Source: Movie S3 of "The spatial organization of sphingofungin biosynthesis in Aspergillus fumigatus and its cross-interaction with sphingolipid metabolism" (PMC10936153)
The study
Sphingofungins are fungal toxins that inhibit serine palmitoyl transferase (SPT), the enzyme of the first step of sphingolipid synthesis. The authors tag the biosynthetic enzymes with fluorescent proteins in A. fumigatus and compare their positions, by spinning disc confocal microscopy, with that of LcbA, an SPT subunit.

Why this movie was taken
It is a live time-lapse of a strain co-expressing SphA-GFP (green; SphA is the aminotransferase of the sphingofungin pathway) and LcbA-DsRed (magenta; used in the paper as the label for endoplasmic reticulum and vesicles derived from it). One merged view, zoomed in on a specific vesicle and the area around it. No drug treatment is stated. The methods give room temperature for time-lapse imaging. Scale bar 0.5 µm. The printed clock runs from 0:00:01 to 0:04:54, read here as h:mm:ss; the methods say time-lapse experiments lasted two to three hours, and the frame interval is not given.

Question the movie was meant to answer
Where is the SphA signal relative to the LcbA signal in a living hypha, and does this change over time?

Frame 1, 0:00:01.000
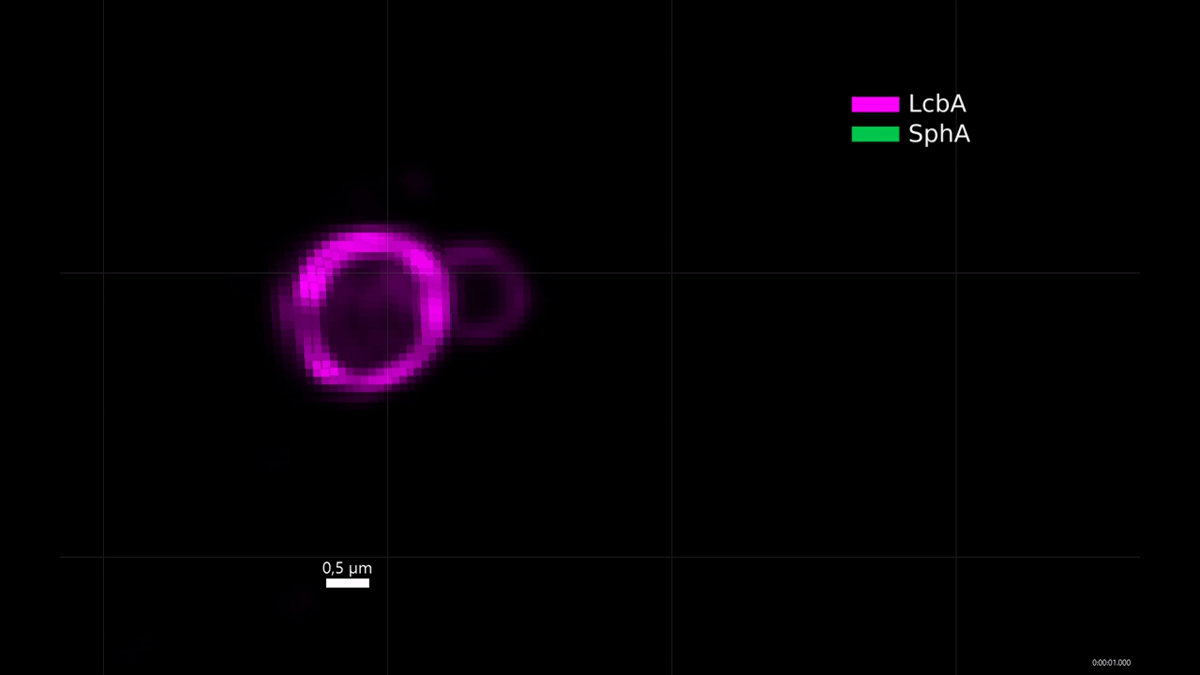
Inside an *Aspergillus fumigatus* hypha, serine palmitoyl transferase (SPT) condenses serine with palmitoyl-CoA to start sphingolipid synthesis. In fungi generally, SPT is a membrane enzyme of the endoplasmic reticulum (ER), so LcbA-DsRed, fused to one of its subunits, marks ER and ER-derived membrane. The same fungus makes sphingofungins, toxins that mimic sphingoid bases and block SPT, and SphA is an aminotransferase of that pathway. A producer must therefore build an inhibitor without shutting down its own essential enzyme. Where SphA-GFP sits relative to LcbA bears on this: separation could shield SPT, whereas shared membranes would put the toxin's synthesis beside its target.

At the start, LcbA lines the boundary of a round compartment about 1.7 µm across, with much weaker signal inside, as expected for a membrane protein in optical section. A smaller, roughly 1 µm compartment abuts it and carries far less LcbA, or lies partly out of focus; one frame cannot say whether the two are docked, budding, fusing or merely neighbours. Size favours vesicles over perinuclear ER: in the study's SphH movie, perinuclear rings are about 2.5–3.5 µm long and LcbA vesicles about 1–1.5 µm, and in its SphD movie unequal LcbA vesicles also stay paired. Only the LcbA channel is displayed in this opening view, so it says nothing yet about SphA.

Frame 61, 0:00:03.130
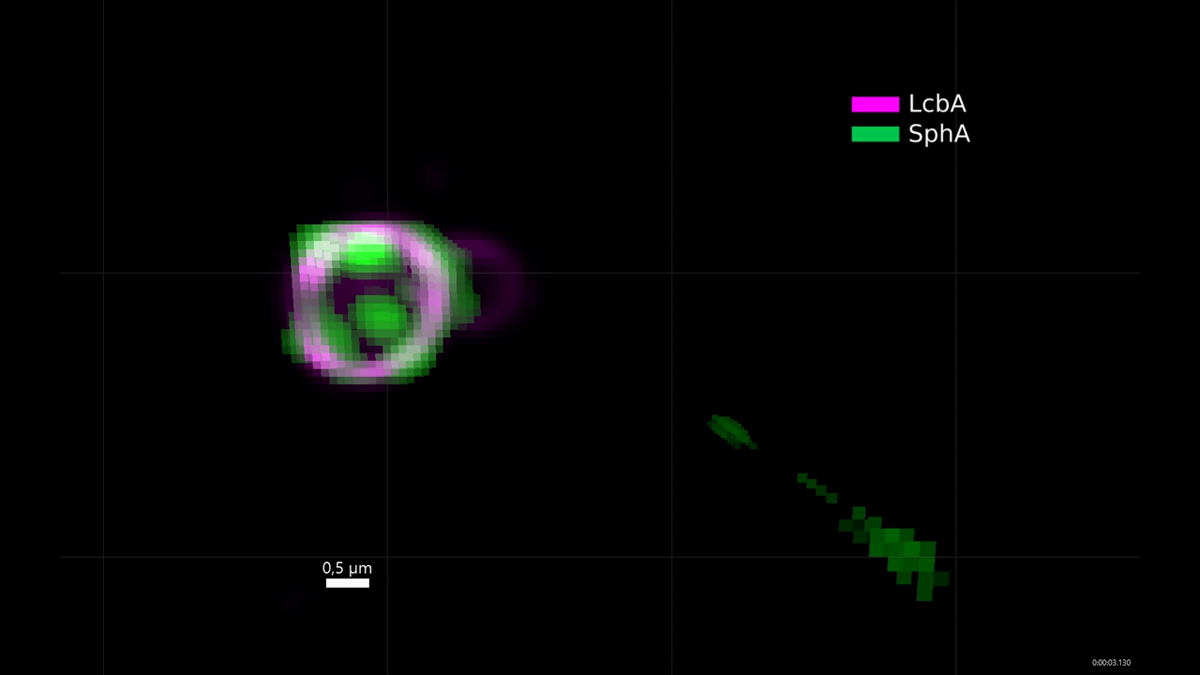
SphA sits on the same compartment as LcbA, so a toxin-pathway enzyme lies within optical resolution of SPT, the toxin's target. SphA is already there when its channel is first displayed, at the same clock time as the opening view, so its appearance is not recruitment.

SphA follows most of the LcbA ring but unevenly, with bright foci on the rim and one inside it. That inner focus could be in the lumen, or on membrane above or below the section. Across the next two images, the lower-left rim focus fades, the inner one dims, and SphA shifts along the border with the smaller compartment, while the LcbA ring barely changes. SphA clusters may be moving along or near the membrane, or passing out of focus.

How fast this is remains unknown. The display brings one new image per clock second, and two to three hours of recording cannot fit such a clock, so a clock second is probably only an image number; the study's SphH analysis movie stamps its images 61 s apart.

Faint SphA-channel patches elsewhere lack visible LcbA. They fall on a line running outward from the centre of the view.

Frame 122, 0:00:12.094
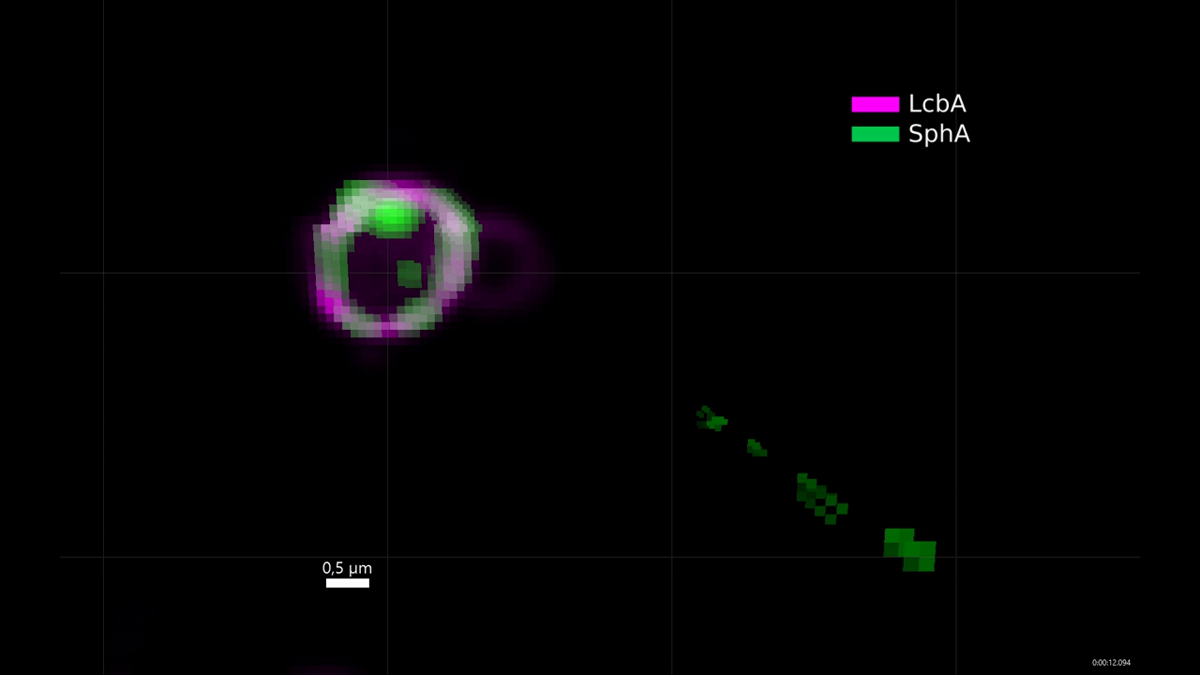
The LcbA-lined compartment and its smaller neighbour shift together by about half a micrometre, with most of the move between a few successive images. Neither fusion nor separation is visible. Moving together does not by itself show that they are tethered, because the whole hypha may be shifting under the microscope. The faint SphA-channel row elsewhere keeps its position, but it is a poor reference: it points at the centre of the view, as a spot fixed to the camera and repeated through the depth of the stack would. Cytoplasmic flow or cytoskeletal pulling could also supply the motion, and nothing here separates these causes.

SphA travels with the compartment: its brightest focus stays on the same side of the rim throughout, so this pool stays with it for these images. The inner focus shrinks, nearly vanishes around the step, and returns only weakly. Because the rim focus persists, general photobleaching is unlikely to explain this; a tilt or shift out of the focal plane is probable. The SphA along the small compartment's border was only transient. That neighbour still carries faint LcbA without lasting SphA, so the two proteins are not matched on every membrane.

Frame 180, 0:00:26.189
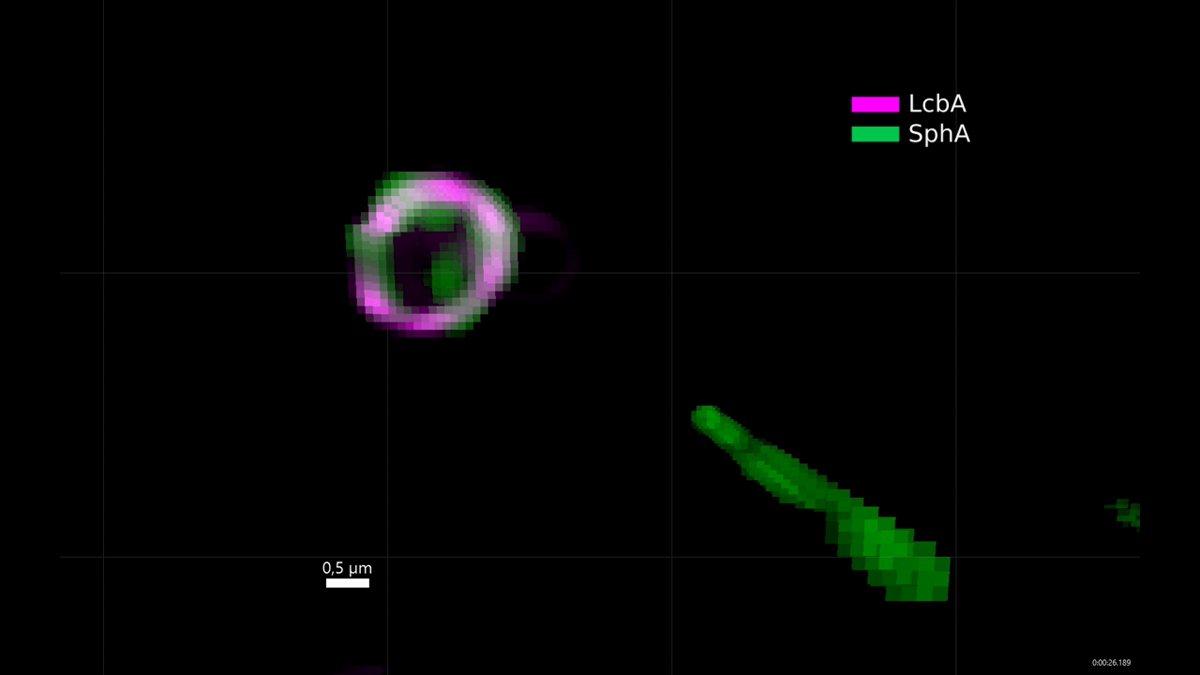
SphA loses its concentrated pool on the LcbA-lined compartment while staying around much of its rim. The bright focus just inside the rim holds until about 0:18, then broadens and fades to a weak band. It fades although the display is brightened roughly 1.7-fold over this interval, so signal really leaves this place in the section. The cluster may be dispersing along membrane, moving out of focus or bleaching in part. The inner focus disappears and returns, ending larger, so it may be crossing the focal plane.

The compartment and its neighbour shift together by another 0.5 µm, still neither fusing nor parting. A separate LcbA patch at the edge of the view shifts by nearly the same distance in the same direction, so the hypha as a whole is probably drifting rather than this compartment being transported.

The SphA-channel patches almost vanish near 0:16, then fill in as a continuous strand, helped by the brighter display. The strand tapers evenly toward the centre of the view, points at it, and does not join the drift. That is how a small spot at one fixed position, present at every depth, looks when a stack is viewed in perspective. It is therefore probably fixed background, not a tubular organelle and not a second site of SphA.

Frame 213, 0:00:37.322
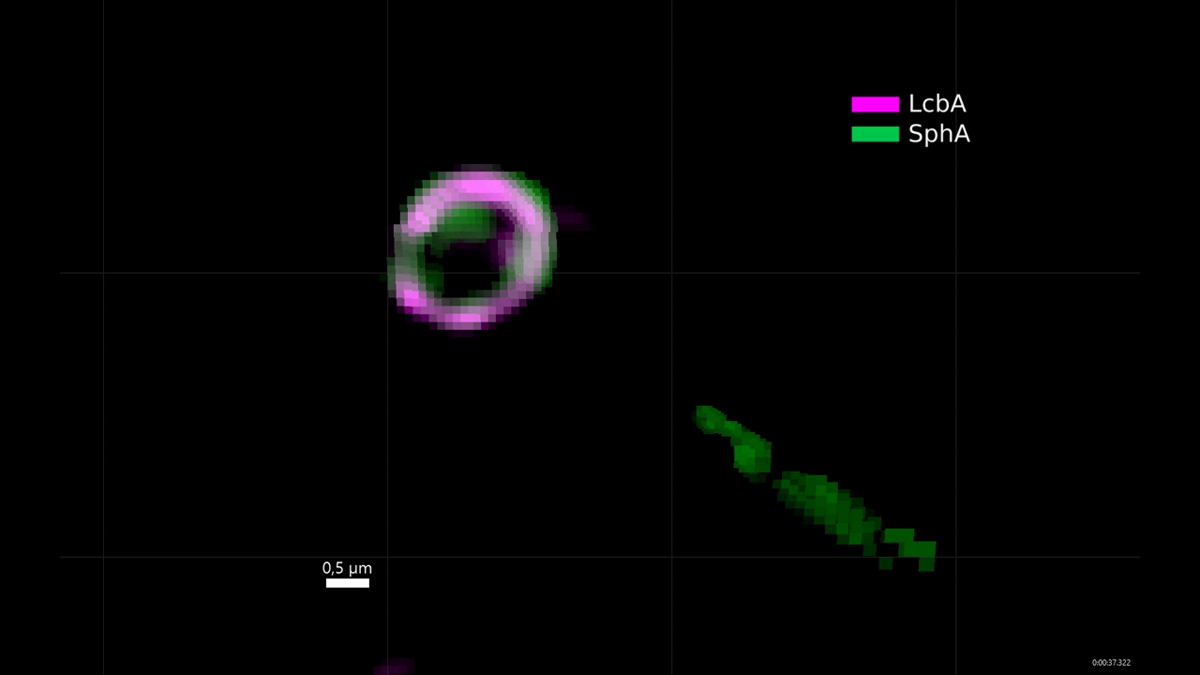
SphA stays with the LcbA-lined compartment as it shifts another 0.4 µm, but the two proteins are arranged differently on it. A left-hand sector of the rim with less LcbA keeps its orientation, so the compartment does not obviously roll in the plane. SphA still covers this sector, and a SphA patch persists inside the upper rim, ending broader, so the concentrated pool has weakened rather than gone. The separate LcbA patch at the edge of the view keeps moving the same way, which again fits drift of the whole hypha.

The other inner SphA focus changes place between images, then is gone by about 0:33. It could be a mobile particle in the lumen or SphA on membrane passing through focus; the frames cannot identify one particle throughout.

The neighbour travels along, but only a stub of its faint LcbA remains visible. The LcbA display is being brightened all through this stretch without the ring getting brighter, so DsRed is probably bleaching, and bleaching with a raised display floor explains the loss better than fusion.

The fixed SphA-channel strand dims and breaks into patches from about 0:35, as a faint, noisy background near the display floor would.

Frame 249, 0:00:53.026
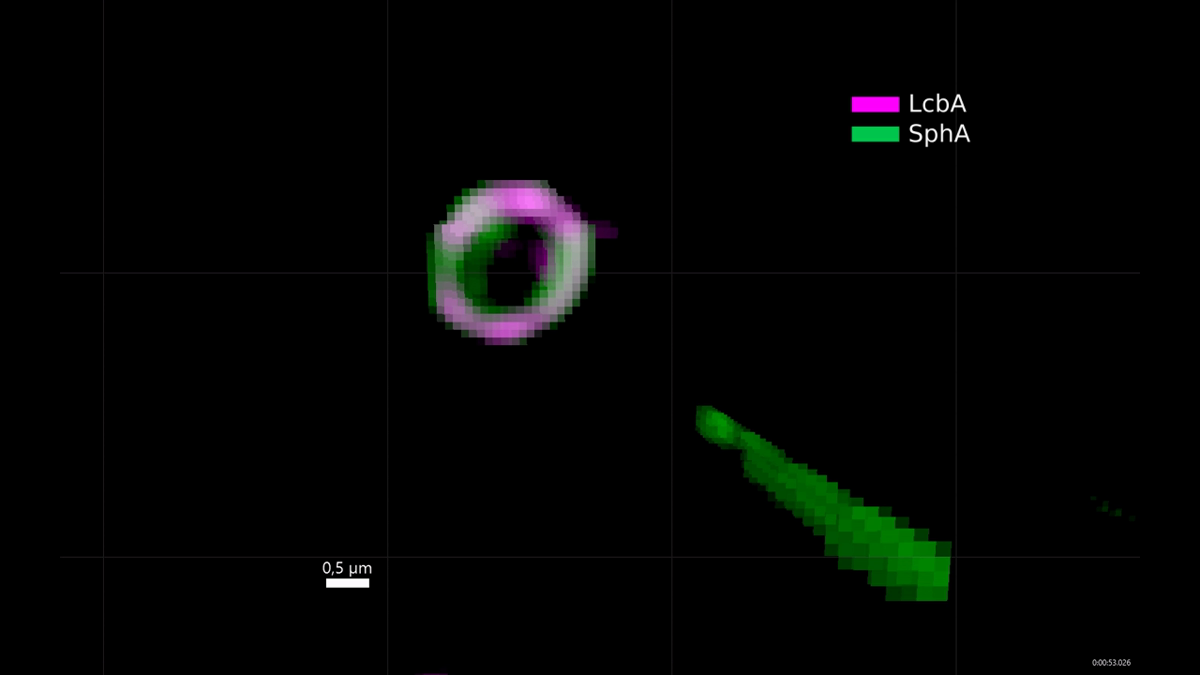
SphA and LcbA keep sharing most of the compartment's rim as it shifts about 0.45 µm over 16 images, without a sudden step. The LcbA patch at the edge of the view shifts about as far in the same direction, so the steady glide is probably drift of the hypha or the sample and not cargo transport. The stub of the neighbour's LcbA travels along, as it would whether attached or merely carried by the same drift.

The LcbA-poor left sector still faces the same way and still carries SphA, so this uneven arrangement persists through many images. Just inside the rim, SphA flickers between the upper and left sides, ending as a left-hand crescent. That is probably tilted or curved membrane entering the section, although SphA moving along the membrane is possible.

The fixed SphA-channel strand alternately breaks up and rejoins, and ends continuous and brighter. The SphA display gain is nearly steady here, so this is fluctuation around the display floor. It still lacks visible LcbA.

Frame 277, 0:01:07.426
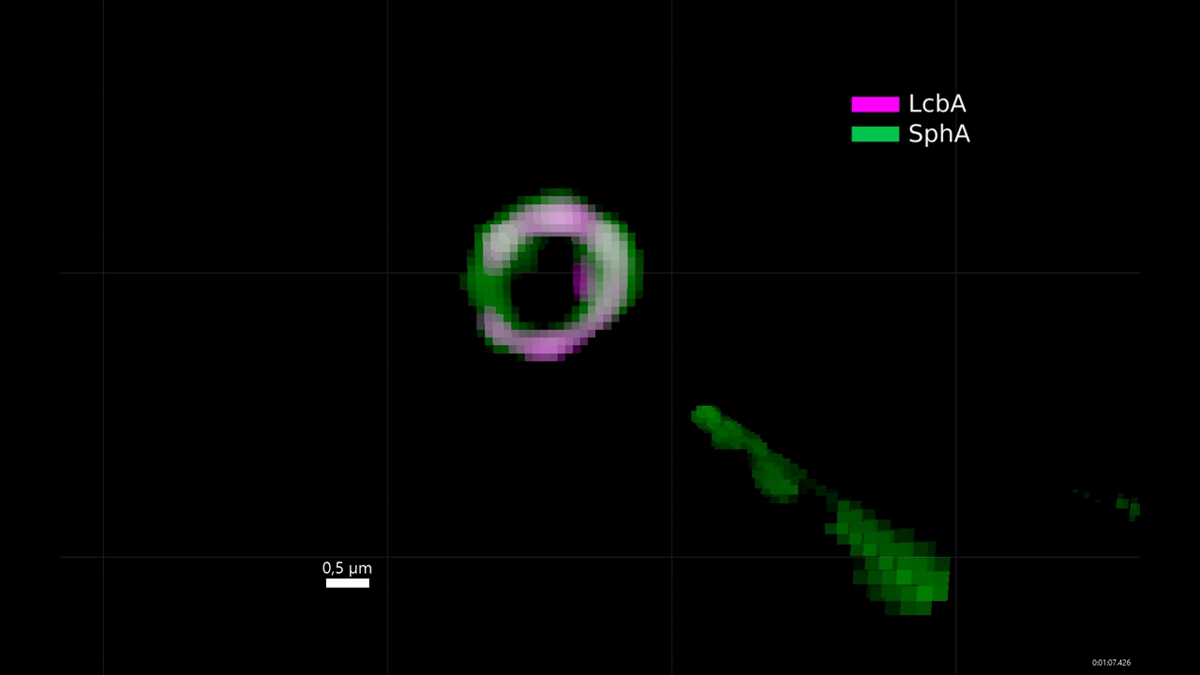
SphA remains on most of the LcbA-lined rim, so toxin-pathway enzyme and SPT stay together as the compartment shifts steadily by another half micrometre. The pace per image and the direction continue the glide that the edge LcbA patch shared until it left view, so drift of the hypha remains the simplest cause.

The LcbA-poor left sector keeps its SphA and orientation. On the opposite side, a small LcbA-rich patch just inside the rim also travels with the compartment, while SphA there is only intermittently visible. This patch could be a membrane fold or curved membrane near the focal plane. Together, these two landmarks show no in-plane rolling and a stable but uneven protein arrangement. Inner SphA still flickers, without a directional trend.

The neighbour's LcbA stub disappears by about 1:00 and does not return, so whether the two stay together can no longer be tested; bleaching, defocus, low signal or separation could explain this.

The fixed SphA-channel strand fragments and rejoins as before, still without visible LcbA. The compartment's approach to it on screen does not show two structures nearing each other in the cell.

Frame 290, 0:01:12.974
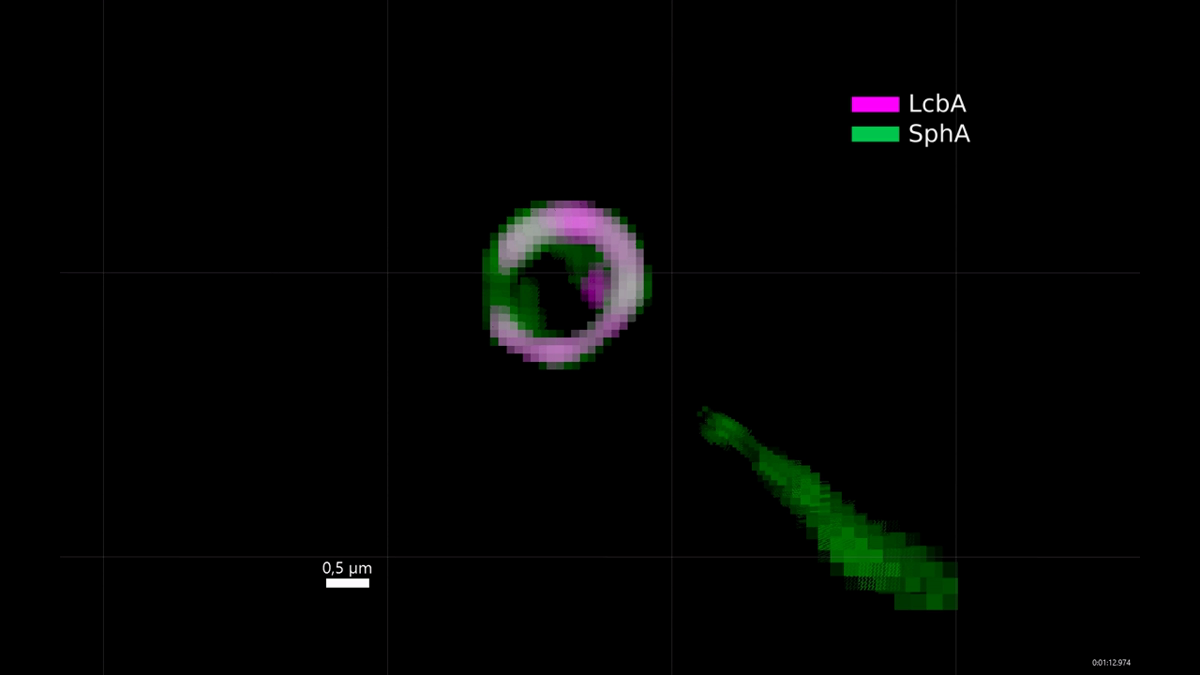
SphA stays with LcbA on the same compartment, so the toxin-pathway enzyme and SPT remain within optical resolution of each other, with no sign of sorting apart. SphA dips below detection at the lower rim more than once, leaving mainly LcbA there, but is back by the end, so this pole has not lost the enzyme. The LcbA-poor left sector still holds SphA and faces the same way.

The small LcbA patch inside the opposite rim becomes rounder and thicker. SphA intermittently overlaps it, as expected if both proteins share a fold or curved membrane; a bud or an attached internal vesicle is also possible. Other inner SphA comes and goes from image to image, again without a direction.

The compartment moves under 0.2 µm, continuing the slow drift. The fixed SphA-channel strand is mostly continuous and its far end shifts slightly as the rendered view itself begins to change, so that shift is not movement in the cell. The strand still lacks visible LcbA.

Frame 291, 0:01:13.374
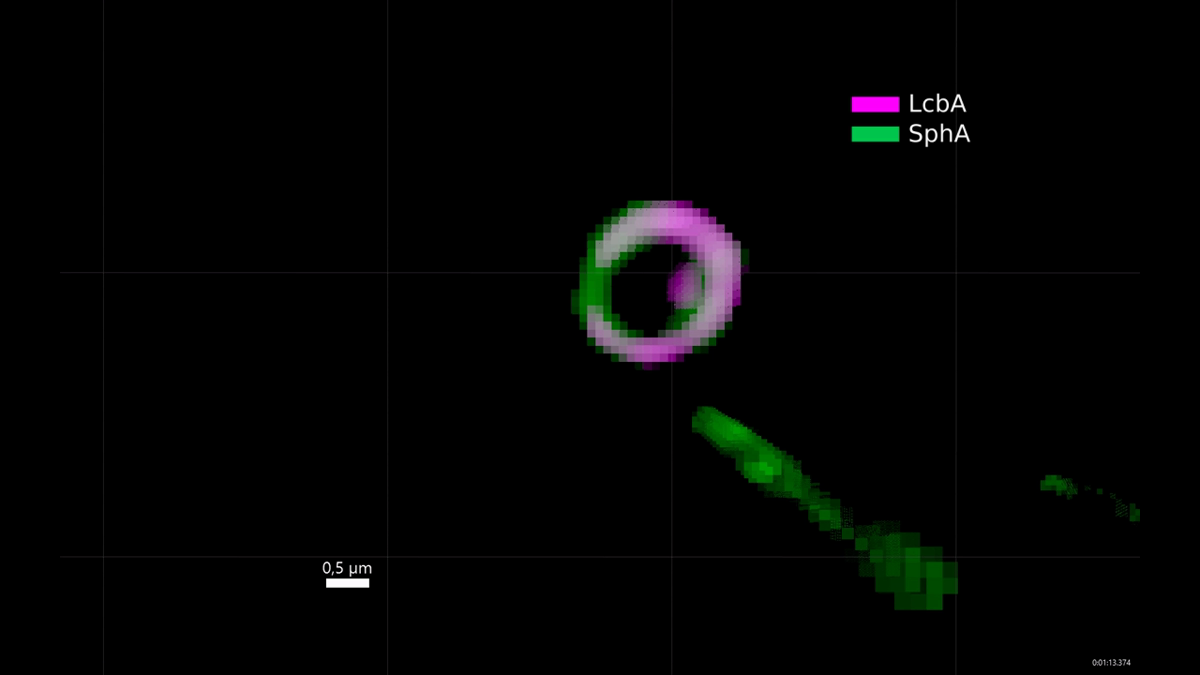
The LcbA-lined compartment jumps about 1.1 µm between two successive images, in the direction of its slow glide. SphA and LcbA jump together: the LcbA-poor, SphA-bearing sector keeps its orientation, as does the LcbA patch inside the opposite rim, so both proteins belong to one structure that does not roll in the plane. That patch now overlaps more SphA.

A sudden displacement of the whole sample explains the jump best. In the study's movies of two other Sph proteins, entire hyphae jump 1.2–1.4 µm between images in the same image direction, while spots fixed to the camera stay put. The SphA-channel strand stays put here too, but it behaves like such a spot and cannot rule this out. No other LcbA structure is in view to test it, so a motor pull, a surge of cytoplasm or release from a tether remains possible but is not needed. No speed can be given, since the true image interval is unknown.

LcbA slightly leads SphA at the rim, possibly from sequential exposure during the displacement rather than sorting. The strand brightens at its near end and thins farther along, and faint SphA-channel signal appears farther away, without LcbA.

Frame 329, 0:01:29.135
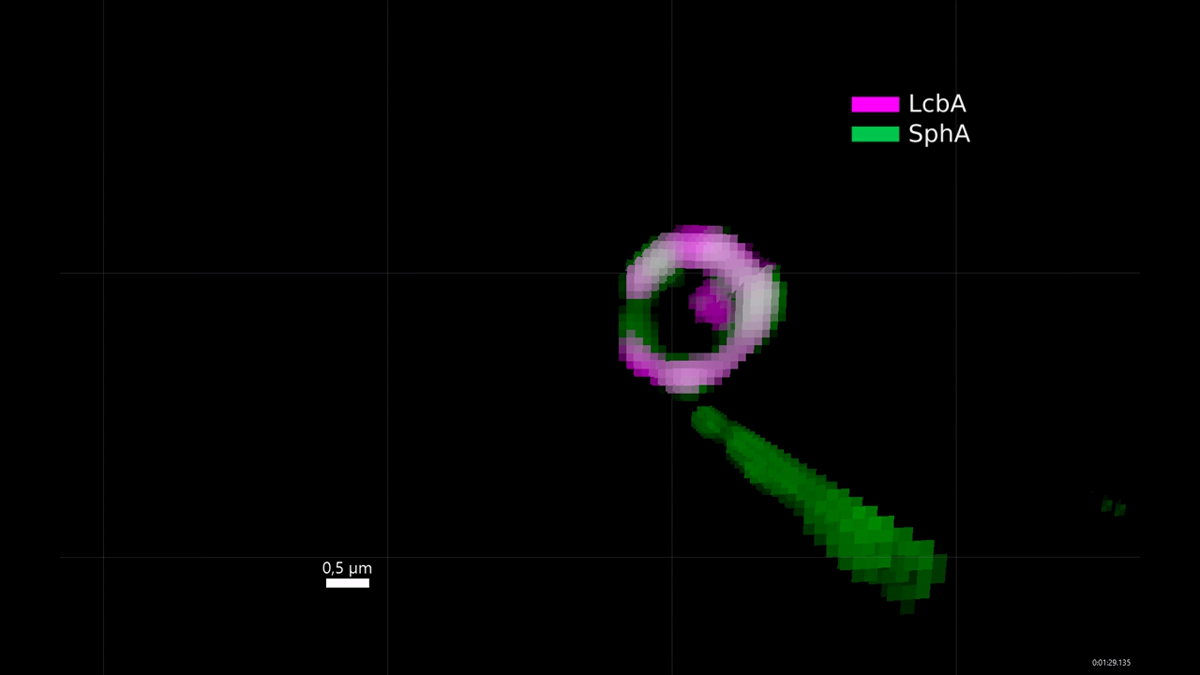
The compartment resumes its slow glide after the jump, covering about 0.5 µm in 16 images without springing back. The pace matches that before the jump, as expected if the sample was displaced once and then went on drifting. SphA and LcbA still share most of the rim, and the LcbA-poor, SphA-bearing sector keeps its orientation.

The LcbA patch near the opposite rim ends rounder and about 0.2 µm farther inward, carrying less SphA than the rim beside it, where SphA repeatedly brightens. This weakens my idea of a fold shared evenly by both proteins. An inward bud or internal vesicle is possible, but so is curved membrane shifting through focus; complete detachment is not shown.

The fixed SphA-channel strand breaks into patches near 1:18, then rejoins. The compartment closes the gap to its tip to roughly 0.1 µm on screen. Because the strand is probably background seen through the whole stack, this nearness says nothing about contact, and the missing LcbA in it says nothing about membrane mixing.

